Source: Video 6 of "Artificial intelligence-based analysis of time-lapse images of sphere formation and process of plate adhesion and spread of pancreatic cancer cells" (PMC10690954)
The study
The authors grow human pancreatic ductal adenocarcinoma cell lines, five classed as epithelial and three as mesenchymal, as spheres, and use time-lapse imaging with deep-learning area measurement to study the spheres forming and their behaviour on ordinary culture plastic.

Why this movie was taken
It belongs to the transfer experiment. Cells were seeded at 3,000 per well in low-attachment 96-well plates for 7 days; the spheres were then moved to flat-bottomed normal 96-well plates in growth medium (RPMI-1640 with 10% serum). Single panel, greyscale transmitted-light view, 4x objective, no fluorescent marker and no drug treatment. Images were taken every 15 min for about 60 h; the printed clock (h:min) runs from 0:00 to 60:45. No scale bar is seen in the supplied frames. The file has no descriptive caption: the cell line is not stated, and by file order it is probably, but not certainly, one of the epithelial lines.

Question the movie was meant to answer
What, if anything, happens to the sphere and its cells over time on a normal culture plate?

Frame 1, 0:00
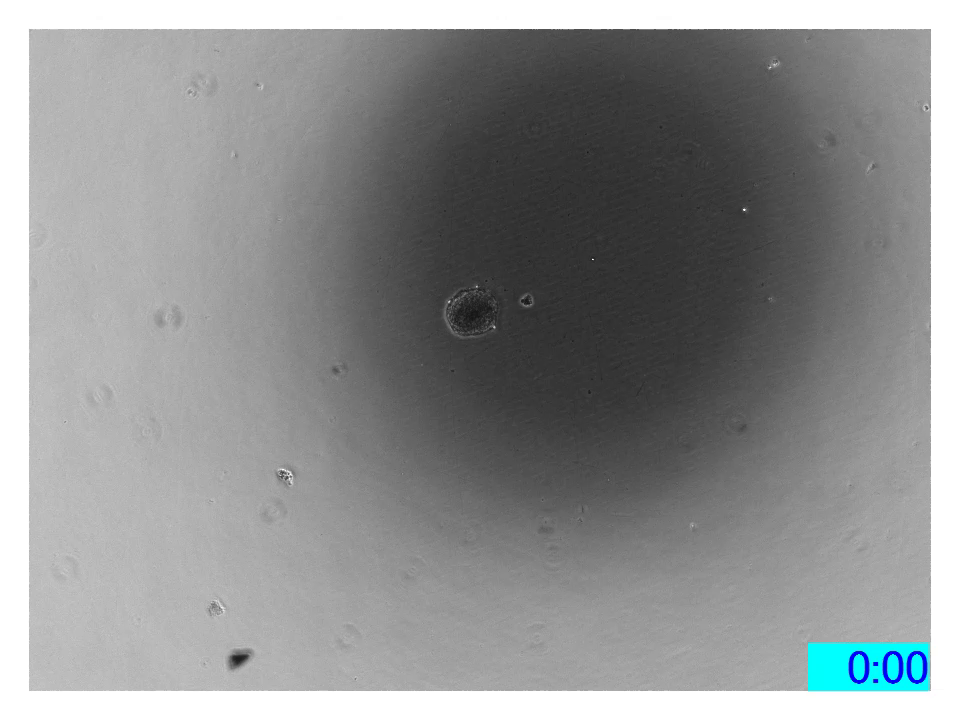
The subject is a ball of human pancreatic cancer cells, built over seven days where the surface gave them nothing to grip, so the cells held mainly to one another. In epithelial carcinoma lines, E-cadherin junctions coupled to contractile actin typically pull such aggregates into compact, smooth spheres, and cells deep inside can receive less oxygen and nutrient. The transfer changes the balance. Ordinary culture plastic adsorbs fibronectin and vitronectin from serum, which integrins can bind, so rim cells can now anchor, extend lamellipodia and pull outward against the cell-cell adhesion and cortical tension that keep the ball round. The experiment asks which side wins: whether the sphere stays intact, spreads as a connected sheet, or sheds single cells.

At this point cohesion still dominates. The sphere is compact and nearly round, with a sharply bounded rim and no skirt of flattened cells on the plastic around it, so spreading has not visibly begun; whether it has already made its first attachments cannot be seen. Its dense, granular body fits many stacked cells, though the broad background shading rules out reading its dark centre as necrosis. A few bright points on the rim are probably rounded, loosely held or dying cells. A much smaller clump beside it is probably a fragment or separate aggregate.

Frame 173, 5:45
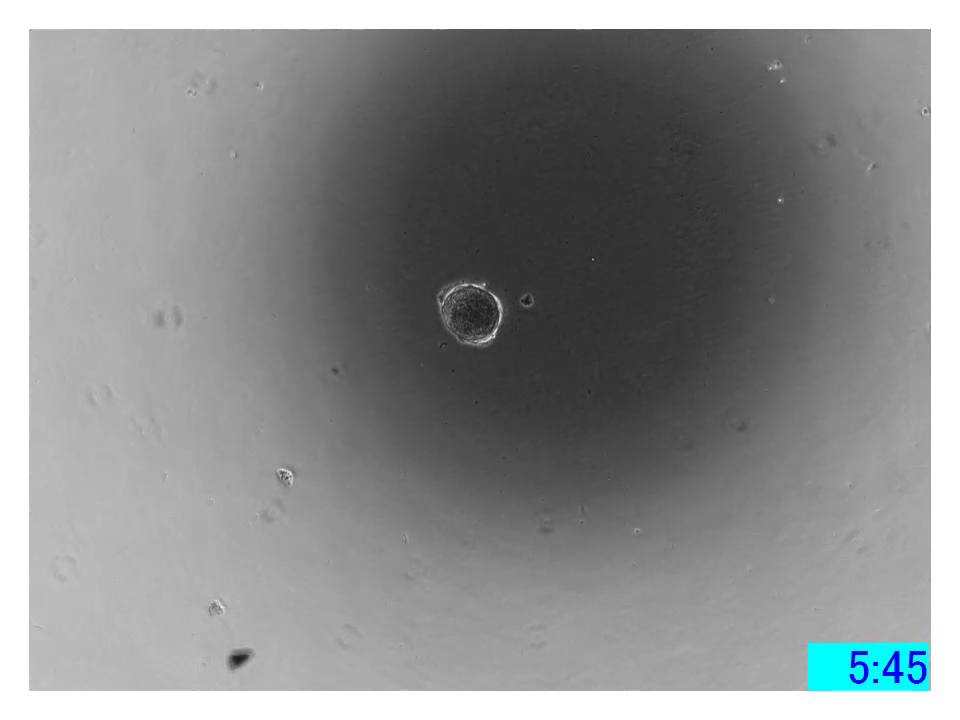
The sphere has probably begun to grip the plastic and spread. For about four hours its footprint barely changed; between about 4:00 and 4:45 a bright, thin border appeared around more of it, and by 5:45 this is an uneven collar, widest on the side away from the small clump. The footprint is now roughly half as large again as at the start. The dense body stays round but has also widened, by about 15-20%, which suggests that the ball is settling onto the plastic as a whole while cells at its base and rim move outward. Part of the brightness may be phase halo, but the outer boundary has itself advanced.

The lag probably reflects the time that rim cells, long without a substrate, need to engage integrins, build adhesions and redirect actin from cortical tension into lamellipodia. Spheroids on adhesive surfaces elsewhere show a similar onset, likened to a droplet wetting a surface, with cell-substrate adhesion competing against cell-cell adhesion (PMC12442610). The collar remains joined to the sphere, with no clear single-cell escape. The small clump shows no spreading, so it may be less viable or poorly attached.

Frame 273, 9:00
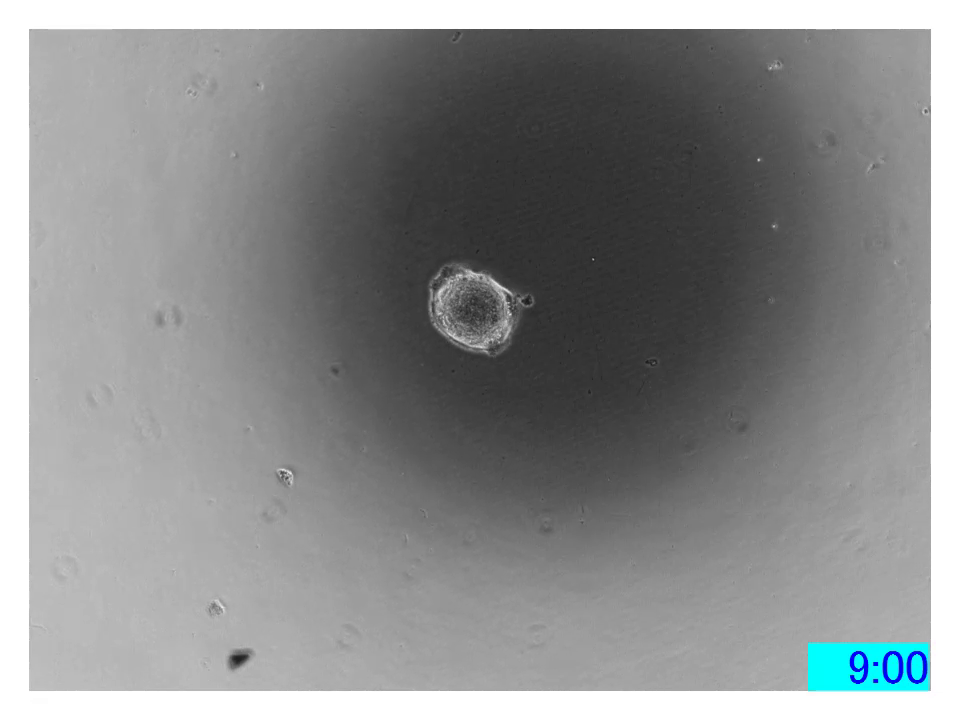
The sphere is now clearly spreading, and the advancing collar confirms that its earlier bright border was more than halo. Its footprint has grown by roughly 80% in about three hours, too fast for cell division to explain, so existing cells must be flattening and moving outward. Rim cells have formed a thin, lobed skirt, with the broadest lobes on opposite sides of the sphere; local differences in adhesion and lamellipodial activity probably make some sectors lead.

The dense body is no longer a fixed dark ball. It kept widening until about 7:15, by a further tenth or so, and then held its width while it brightened steadily from the margin inward, leaving a smaller dark centre. The stack is probably slumping and thinning as its outer cells are drawn toward the plastic. The skirt remains continuous, so cell-cell junctions probably still hold, and no cell has clearly escaped. Its edge has all but reached the small clump, which stayed in place; whether they have joined is unclear.

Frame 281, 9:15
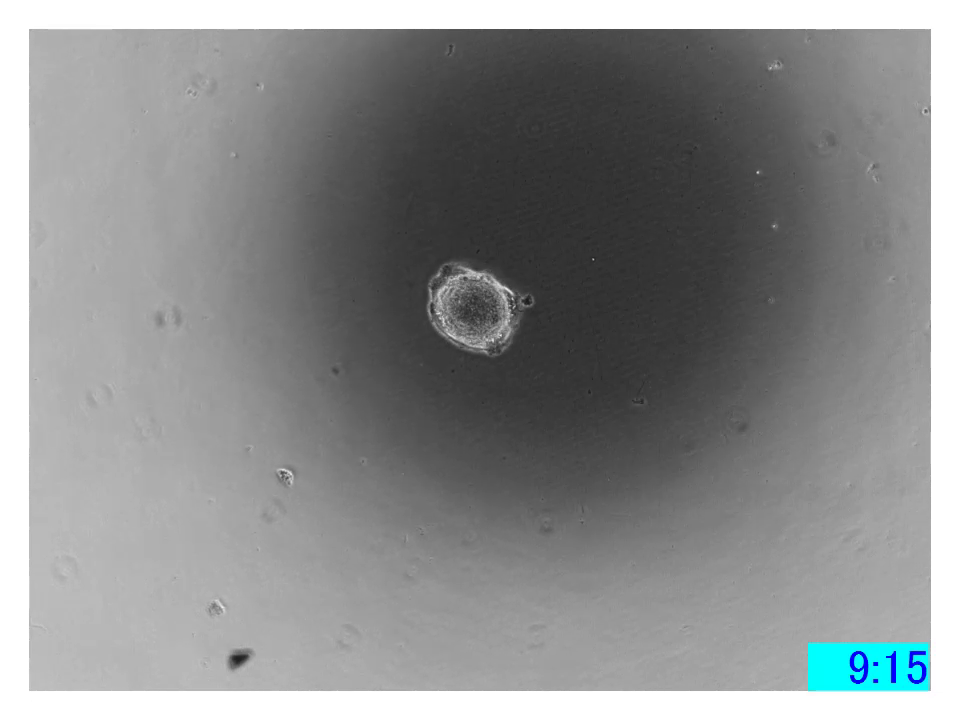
The spreading sphere did not visibly change over these 15 minutes. The skirt keeps the same lobes, remains continuous around the dense body and has shed no clear single cell. This doesn't mean spreading has stopped: at the pace of the previous three hours, the edge would advance only a small fraction of the sphere's radius in this time, too little to separate from frame-to-frame variation.

The lobes also have not pulled back. Individual lamellipodia can extend and retract within minutes, so the stable outline fits rim cells that are probably anchored by integrin adhesions and still braced against their neighbours, though one short interval can't prove it. The small clump stays at the skirt's edge, and whether it has joined is still unclear. The broad background shadow has shifted, so small brightness changes in the sphere shouldn't be read as further thinning.

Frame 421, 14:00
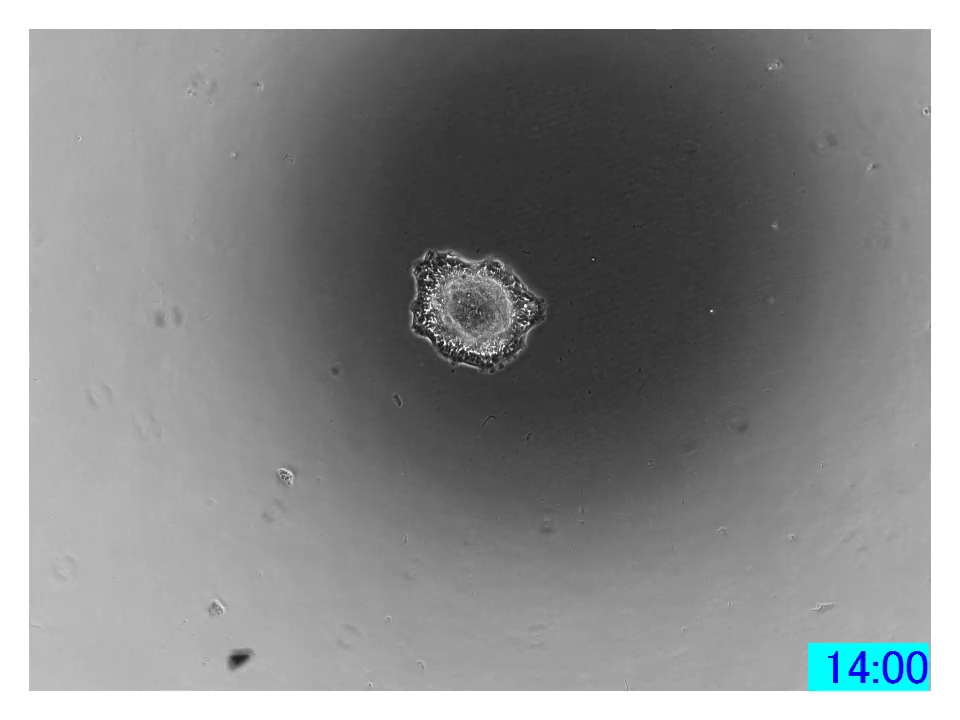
The sphere is spreading steadily as a connected sheet, with no clear single-cell escape. Its footprint has nearly doubled in under five hours, so the apparent stillness at 9:15 was not a stall. Rim cells now form a full ring around the dense body. Dark, flattened cells are separated by short bright borders, often aligned radially, probably thicker or loosened cell margins or narrow gaps as cells stretch outward.

The stacked body keeps about the same width while its centre looks paler, which suggests it is feeding cells into the skirt and thinning, though height can't be measured here. The edge has become scalloped: projecting corners are probably led by cells with strong adhesions and lamellipodia, and the inward-curving stretches may be held back by junction-linked actin tension.

The advancing sheet met the small clump and enclosed its position by 10:45; whether it fused with the clump or covered it is unclear. A pointed lobe now lies on that side.

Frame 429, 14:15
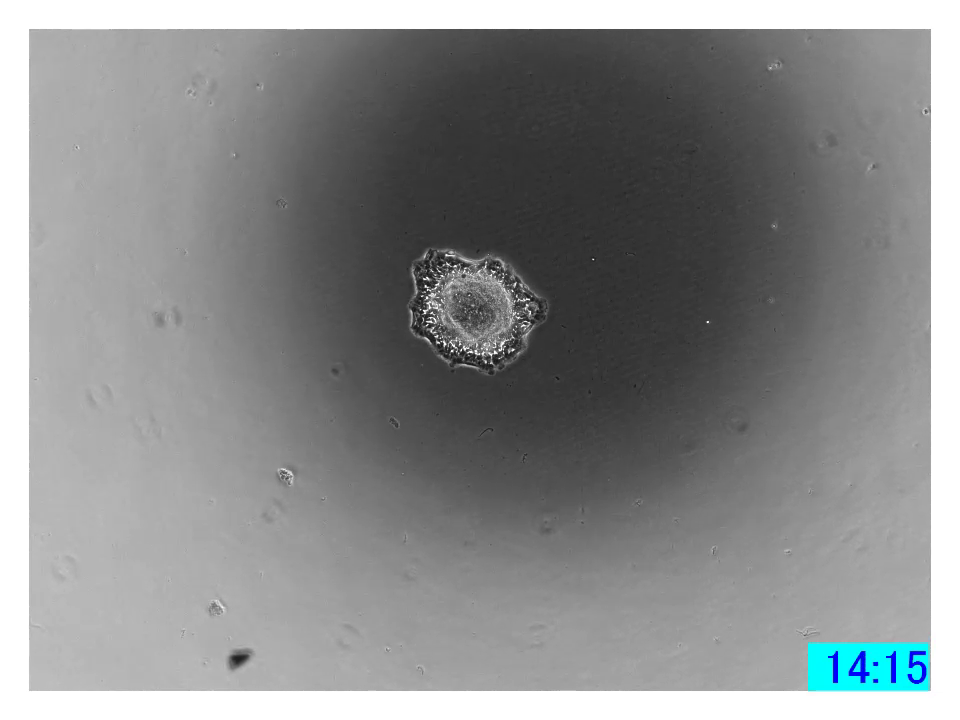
The sphere did not visibly advance over these 15 minutes. Its skirt keeps the same corners and inward-curving stretches, the stacked body keeps its width, and no cell has clearly left. As at 9:15, one interval is too short to show spreading at the pace of the preceding hours, so this is not evidence of a stall.

The interval does support firm attachment. Several loose particles around the sphere drifted, probably carried by the medium, while the sphere and its outline stayed in place. That fits a skirt anchored to the plastic through integrin adhesions, although a heavy sphere could also resist weak flow.

Within the skirt, the short bright cell borders differ slightly in detail while the ring as a whole persists. Cells there may be shifting against one another behind a steady edge, but the differences are too small to separate from focus or frame-to-frame variation.

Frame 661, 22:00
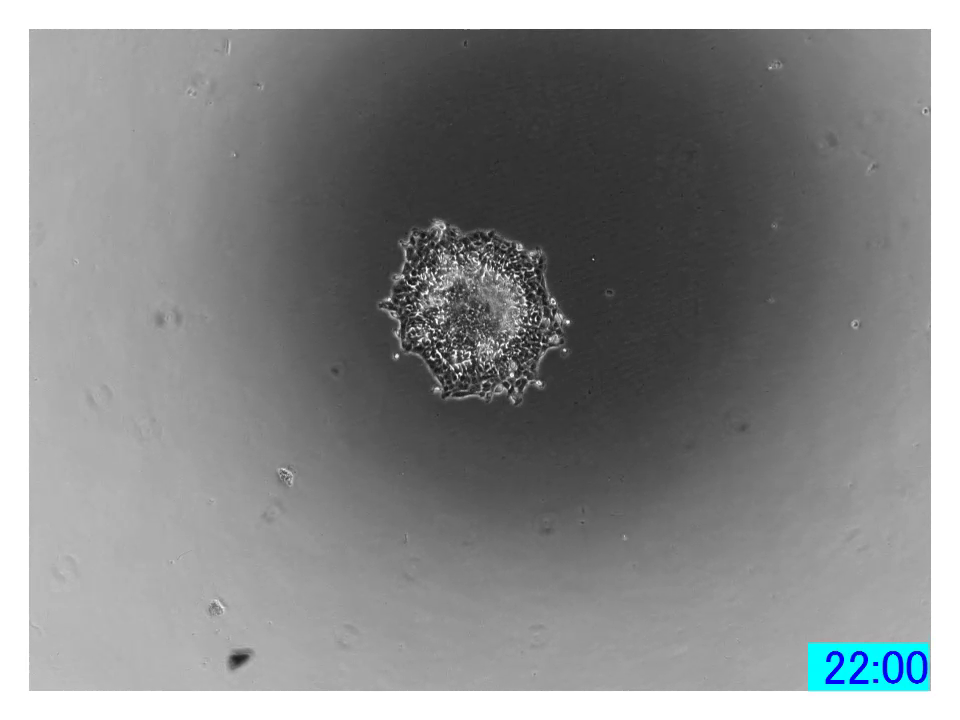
The sphere is collapsing into the spreading sheet. Its footprint has nearly doubled in under eight hours, mostly through cells flattening and moving outward, though division could now contribute a little. The stacked body has lost its sharp boundary: by about 18:00 its margin had broken up and begun to blend into the skirt, leaving a patchy, mottled middle. Cells there are probably descending and intercalating into the layer below, as substrate adhesion outcompetes the cohesion that kept them piled up.

The sheet remains continuous, with inward-curving edges between projecting corners, which fits junction-linked tension between leading cells. The pointed lobe beside the former clump sharpened until about 20:00, then was largely absorbed as neighbouring sectors caught up.

From about 17:00, bright rounded cells appeared at the rim, and several now sit at its corners or just outside. They could be dividing, dying or loosening from their neighbours. A few look separate, but none has clearly crawled away, so this is at most the start of shedding.

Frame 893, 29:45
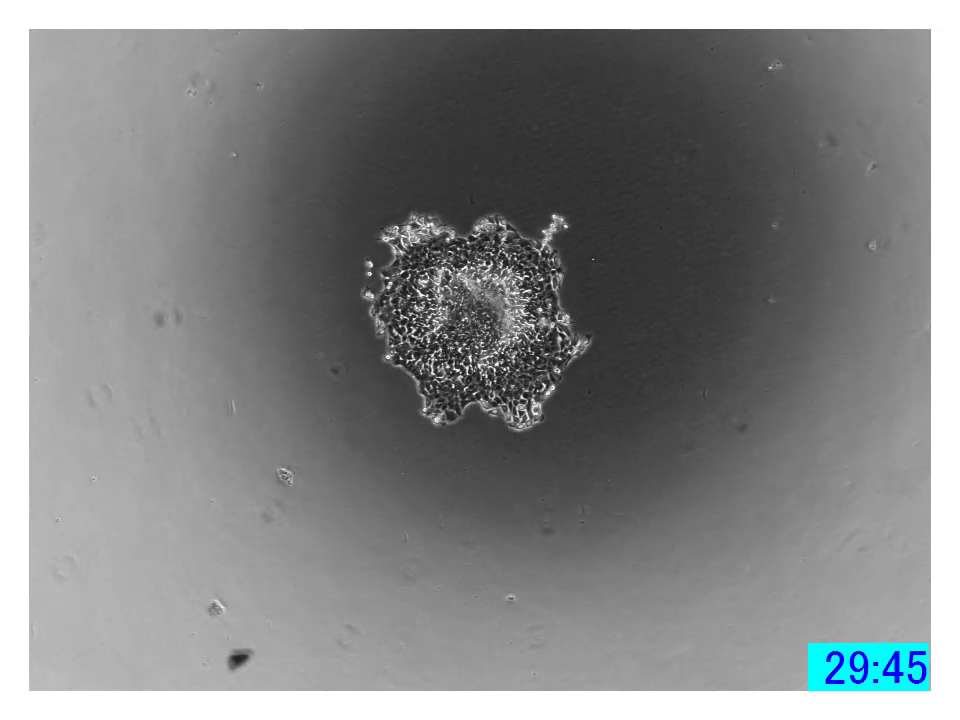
The spreading sheet is now advancing unevenly, led by groups of cells. Its footprint has grown by roughly a third to two fifths in under eight hours, clearly slower than before. The remaining stack may have fewer cells to feed into the sheet, while junctional tension still restrains the edge.

Several corners have become multicellular lobes, with deep inward curves between them. Two lobes, on opposite sides of the sheet, are filled with brighter, less flattened cells, so adhesion to plastic or neighbours is probably weaker there. From about 24:30 another corner drew out into a spike, which became a narrow, loose chain of cells by 29:45. Follower cells may be trailing leaders through remaining junctions.

Elsewhere, a small elongated group looked separate around 25:45, but the advancing edge had met it by 27:15, so apparent shedding can be temporary. A few rounded cells sit just off the rim; their viability is unclear. The mottled centre still stands apart from the flatter ring, so the collapse remains incomplete.

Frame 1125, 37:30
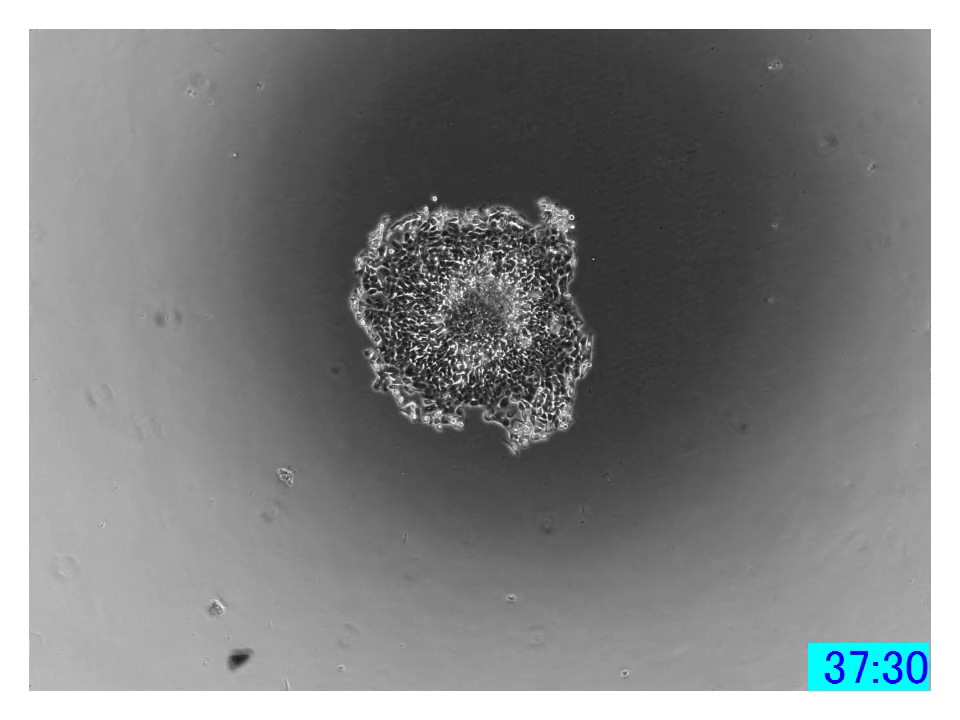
The sheet keeps spreading as one connected body, and its edge is evening out as lagging sectors catch up with the leading lobes. Its footprint has grown by roughly 30%, at much the same edge speed as in the previous interval, so the earlier slowdown has not clearly deepened. Neighbouring lobes have merged across one inward curve, while the notch between two others persists; junction-linked actin tension probably still restrains the edge there.

The loose chain of cells did not escape. Its tip looked nearly detached around 31:00, but the sheet advanced beneath it and the cells gathered into a bright clump at that corner, again showing that loosening can reverse. Bright, loosely packed cells now line most of the rim, suggesting weaker adhesion to neighbours or plastic there, though some could be dividing. A few rounded cells remain just outside.

Farther in, bright cell margins radiate from the smaller, mottled centre, consistent with cells being pulled outward from the remaining stack.

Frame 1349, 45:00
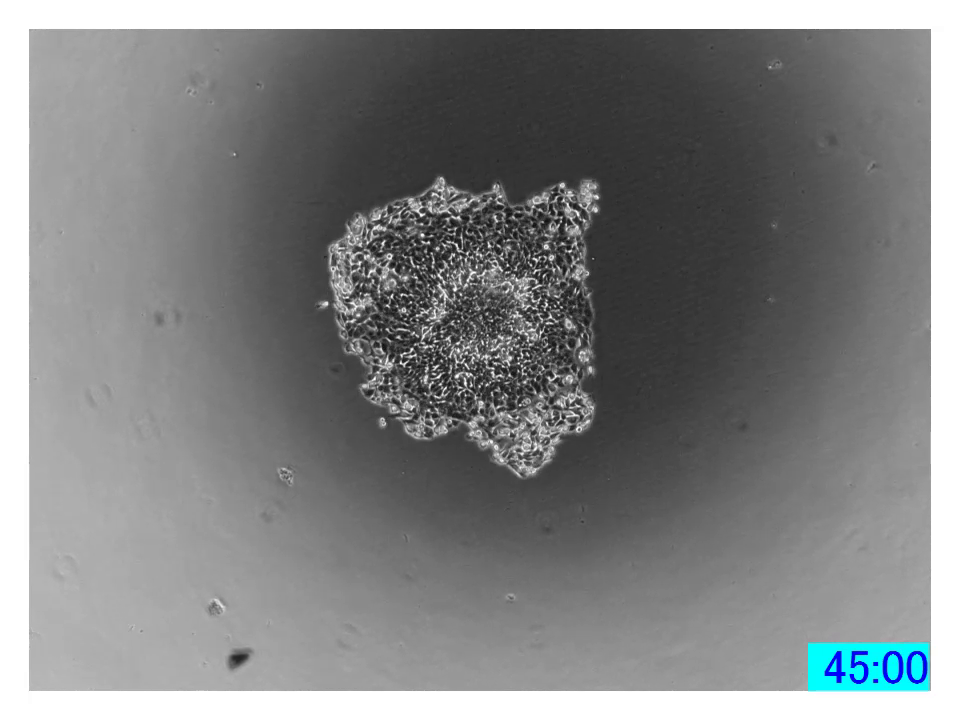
The connected sheet keeps expanding, but the push is lopsided and the first clear hole has opened and healed behind its edge. Its footprint has grown by roughly 30%, mostly on the flank away from the stalled side and at the lobes, while the foremost part of the opposite flank has barely advanced since 37:30. The stretch beside it filled in, leaving that flank nearly straight; junction-linked actin tension between its corners may be holding it back.

The earlier notch is now only a shallow dip. Behind the neighbouring lobe, a hole several cells wide appeared at about 41:45, widened until about 42:30, and was filled by about 43:45. Rim cells had probably pulled away faster than their followers could keep up, parting weak junctions. The lobe stayed smooth-edged until the hole was at its widest, then became a pointed mass of bright, crowded cells as the hole closed. The chain-derived corner still leads, with rounded cells at its tip.

The mottled centre blends further into the sheet, consistent with continued thinning of the stack. Scattered rounded cells within the sheet could be dividing or dying, so proliferation may now contribute to growth. A few cells sit just outside the rim, but shedding remains minor.

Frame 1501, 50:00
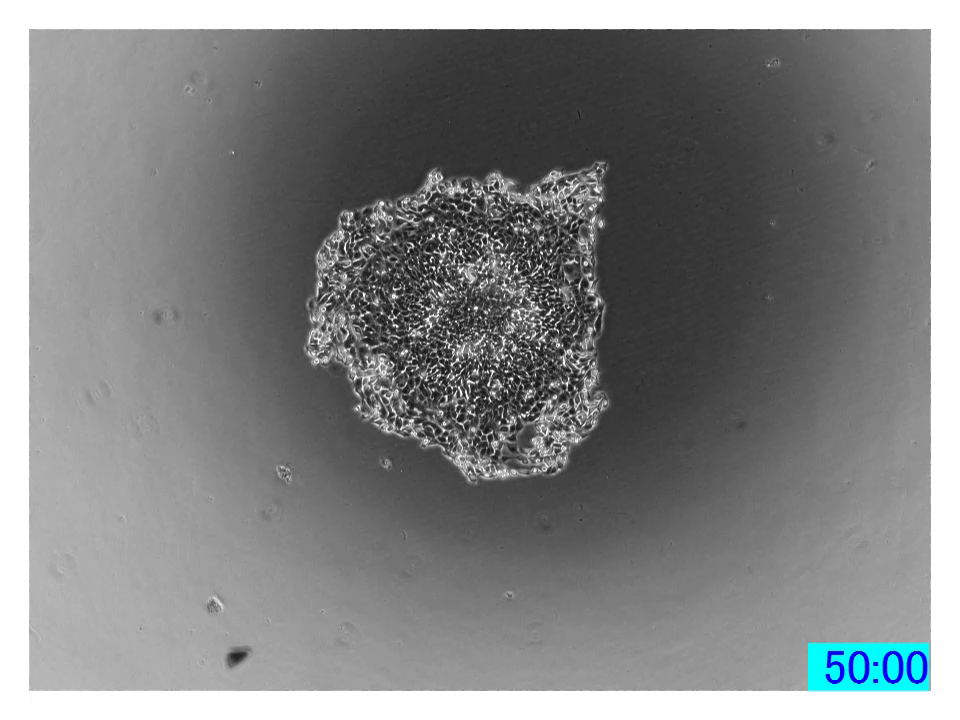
The sheet is still expanding as one body, and gaps are again opening behind its edge. Its footprint has grown by about 20%, most clearly on the flank away from the nearly straight side and where the shallow dip filled in; the straight side itself advanced slightly. The pointed, crowded lobe blunted by about 46:30. Behind that lobe's rim, a smooth patch resembling bare plastic was clear by 48:15 and is now crossed by thin cell strands. Rim cells have probably pulled outward faster than their followers could fill in, parting weak junctions; cell loss there is an alternative. Behind the straight side, one pale patch holds a broad, very flat cell rather than bare plastic, so cells there are probably being stretched thin.

Loose, bright cells now form an almost continuous outer band, while the centre blends further into the sheet.

A pair of rounded cells moved several cell widths outward until about 48:00, turning as it went, then stopped and lost its bright, round profile, perhaps by flattening onto the plastic. It is the clearest separation so far, though crawling and drift can't be distinguished. Another cell outside the opposite flank's leading edge was overtaken by 47:30.

